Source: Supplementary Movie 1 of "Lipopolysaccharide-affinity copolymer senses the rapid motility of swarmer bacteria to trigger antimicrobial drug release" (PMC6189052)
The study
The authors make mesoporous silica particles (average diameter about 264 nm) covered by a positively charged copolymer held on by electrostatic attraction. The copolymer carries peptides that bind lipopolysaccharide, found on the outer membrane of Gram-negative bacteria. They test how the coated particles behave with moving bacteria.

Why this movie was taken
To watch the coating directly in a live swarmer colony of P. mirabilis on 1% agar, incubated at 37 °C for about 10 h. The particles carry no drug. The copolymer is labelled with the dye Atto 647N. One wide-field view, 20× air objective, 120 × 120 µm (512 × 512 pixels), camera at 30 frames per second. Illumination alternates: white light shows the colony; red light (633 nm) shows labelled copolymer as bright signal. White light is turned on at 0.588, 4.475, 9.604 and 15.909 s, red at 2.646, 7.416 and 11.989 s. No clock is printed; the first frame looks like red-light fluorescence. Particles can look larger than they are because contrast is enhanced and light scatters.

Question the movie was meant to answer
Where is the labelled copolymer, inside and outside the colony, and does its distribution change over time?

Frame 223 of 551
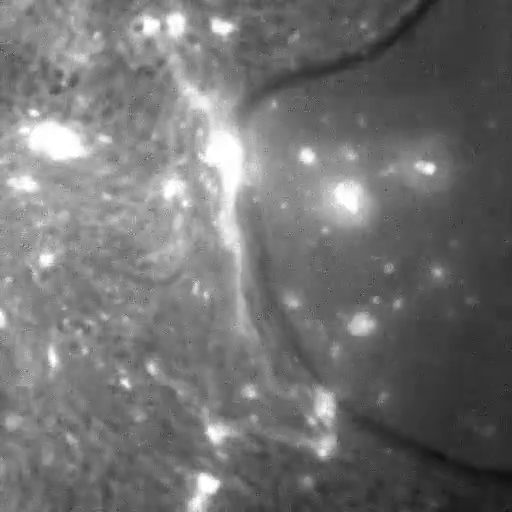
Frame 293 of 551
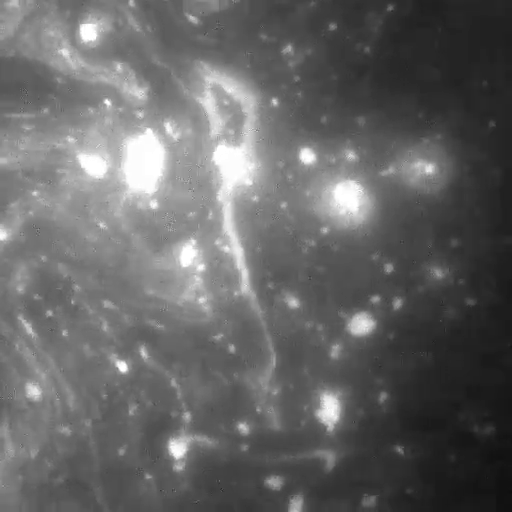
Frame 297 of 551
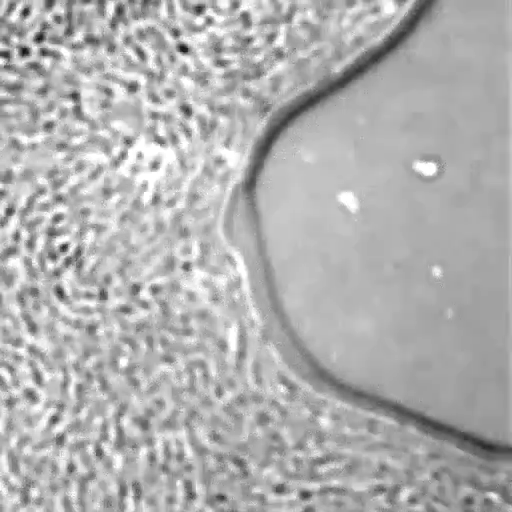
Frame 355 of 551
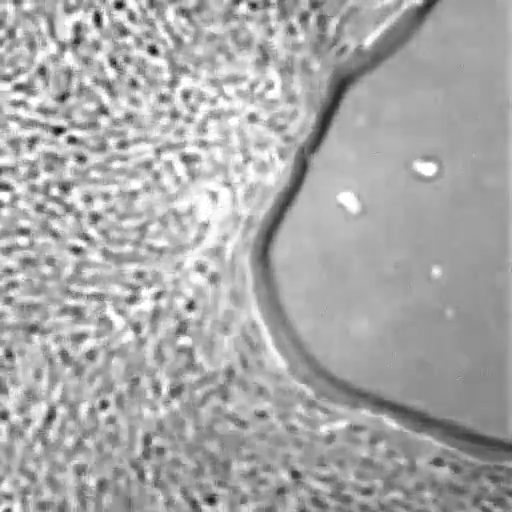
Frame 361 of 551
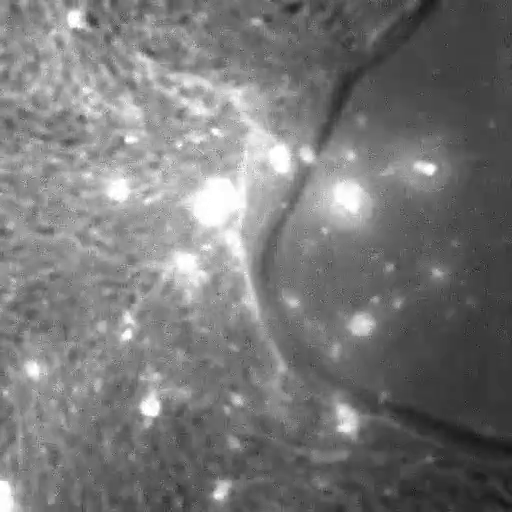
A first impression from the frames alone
Thin copolymer strands survive seconds of vigorous swarm mixing. Seen: strands a few micrometres wide stretch, fold into a loop and wind into nested arcs, with dark gaps remaining for about 2-4 s within each red period. White light before and after shows packed cells across the same region, including the unlabelled gaps. Inference: freely swimming coated cells should exchange places and roughen such strands, and dissolved copolymer should diffuse out. The carrier may therefore be agglutinated or poorly motile cells, or material in another layer such as the film's upper surface. A further option is a gel formed when the cationic copolymer binds anionic slime. P. mirabilis is known to make an acidic capsular polysaccharide (Cmf) that aids swarming, so LPS is not the only candidate partner.

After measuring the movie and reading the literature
Polymer strands seem to lag swarming bacteria
In one movie of a Proteus swarm, shed dye-labelled polymer stayed in threads about 2-3 micrometres wide for at least 2 seconds at a stretch and moved more slowly than the bacteria measured at the same places just before and after, which hints, but does not prove, that it is not simply a coat on freely swimming cells.

Three tests that would decide the carrier could not be run: labelled cells and copolymer imaged together, depth, and copolymer without its peptide. What follows is one movie of one colony.

The threads are real. In 2 of 2 later red windows a vertical strand, a folding loop and nested arcs lie in the colony, and cross-fades show packed cells over the same ground. I could measure width on one strand. It narrows from 3.6 to about 2.7 µm over 2.0 s, and stays at 2.3-2.7 µm over a later 2.5 s. If it is the same strand, it lasted about seven seconds; the interval between was not seen, and the strand fades toward the end. Dissolved polymer, or polymer spread over independently wandering cells, should widen, unless stretching offsets it.

The copolymer also seems slower than the cells. Cell medians are 10-15 µm/s and copolymer medians 3-5 µm/s. Of 803 tracked spots in the colony, 52 exceed 9 µm/s. At the strand, cells run at 12.6 µm/s before the red window and 12.9 after; copolymer between runs at 3.7. At the arcs the figures are 8.5, about 5 and 9.1.

Several measurements weaken this. Fluorescence speed is underestimated by at least 20%, and beads on the strand reach 5-8 µm/s, so I trust only a two- to three-fold lag. Copolymer direction matches cell direction at 3 of 6 light switches and not at the other three. A large clump approaches cell speed. The front is faster in 2 of 3 red windows but slower in the first, so red-light slowing is unlikely but not excluded. Carrying the red pattern with the cell flow gave no answer. Of the controls, spots match cells in Movie 3 but lag strongly in Movie 2, where there are no strands; slowness alone therefore does not identify the strand material.

The reading I favour, at about even odds, is cohesive material, a slower layer, or both. Gel with slime, agglutinated cells and surface film cannot be told apart here.

Fig. 6 of the source outlines this strand, and the text attributes the streaks to transport by motile cells; I found no width, lifetime or speed there. The nearest paper opened has surface beads flowing more slowly than cells in B. subtilis swarms. What is left as new is a set of numbers for copolymer strands in one P. mirabilis colony.

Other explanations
1. Copolymer coats freely swimming cells (the paper's wording), about 15% as main carrier of the visible strands. For: direction agrees at 3 of 6 switches; strands follow swirls. Against: apparent lag, no widening. A faint fast coat is not excluded.
2. Ordinary coherent flow preserves any strand, and the lag is partly measurement bias (static background, motion along uniform strands), about 25%. For: at least 20% underestimate; cell flow keeps 0.58-0.86 autocorrelation over 1.6 s; strain only 0.4-0.5 /s. Against: spot tracking is also slow, and that tracker shows no lag in Movie 3. The lead's own refuting test, labelled cells without copolymer, was not possible.
3. Red light slows cells, or timing is uneven, about 7%. For: front slower in the first red window (0.5 against 1.9 µm/s). Against: front faster in the other 2 of 3; no recovery ramp.
4. Dissolved copolymer, under 3%: it should spread widely.
5. Thermal collapse of the polymer alone, under 3%: cloud point 53 °C.
Upper or lower layer, and capsule, LPS, DNA or agglutinated cells, cannot be separated.

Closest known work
PMC4613199 (opened in part), nearest: submicron beads at the upper surface of a B. subtilis swarm flow at 6.7 µm/s, against about 10 and over 20 µm/s for cells in earlier separate work. Same: surface material slower than cells. Differs: beads, another species, no strands. 
PMC6202419 (opened in part): S. marcescens cells slow strongly at the top of a surfactant-covered swarm. Same: a slow upper layer. Differs: no polymer. 
PMC6881698 (opened in part): gold nanorods above a B. subtilis swarm travel at about 16 µm/s, so upper fluid is not always slow. 
PMC6189052 (opened): the source, streaks described, no speeds found. 
PMC11135144 (abstract only): strong coupling between swarm layers, against easy layer separation. 
Left as new: width, persistence and an apparent speed lag of copolymer strands in one P. mirabilis movie.

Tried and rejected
Carrying red images across white gaps with the measured cell flow: no clear best speed factor, correlations 0.27 or less; the control peaked above 1.0. So whether cell flow explains strand positions is unresolved. Ridge length as strand score: Movie 3 halos score as high as the main movie. Area-based front segmentation: noisy, replaced by rim tracking, itself rough. Simultaneous cell and copolymer speed in cross-fades: apparent speed falls as cells fade into fluorescence, ambiguous. Material stuck to agar: in-colony positions match only at chance. Capsule role: one search, no test.

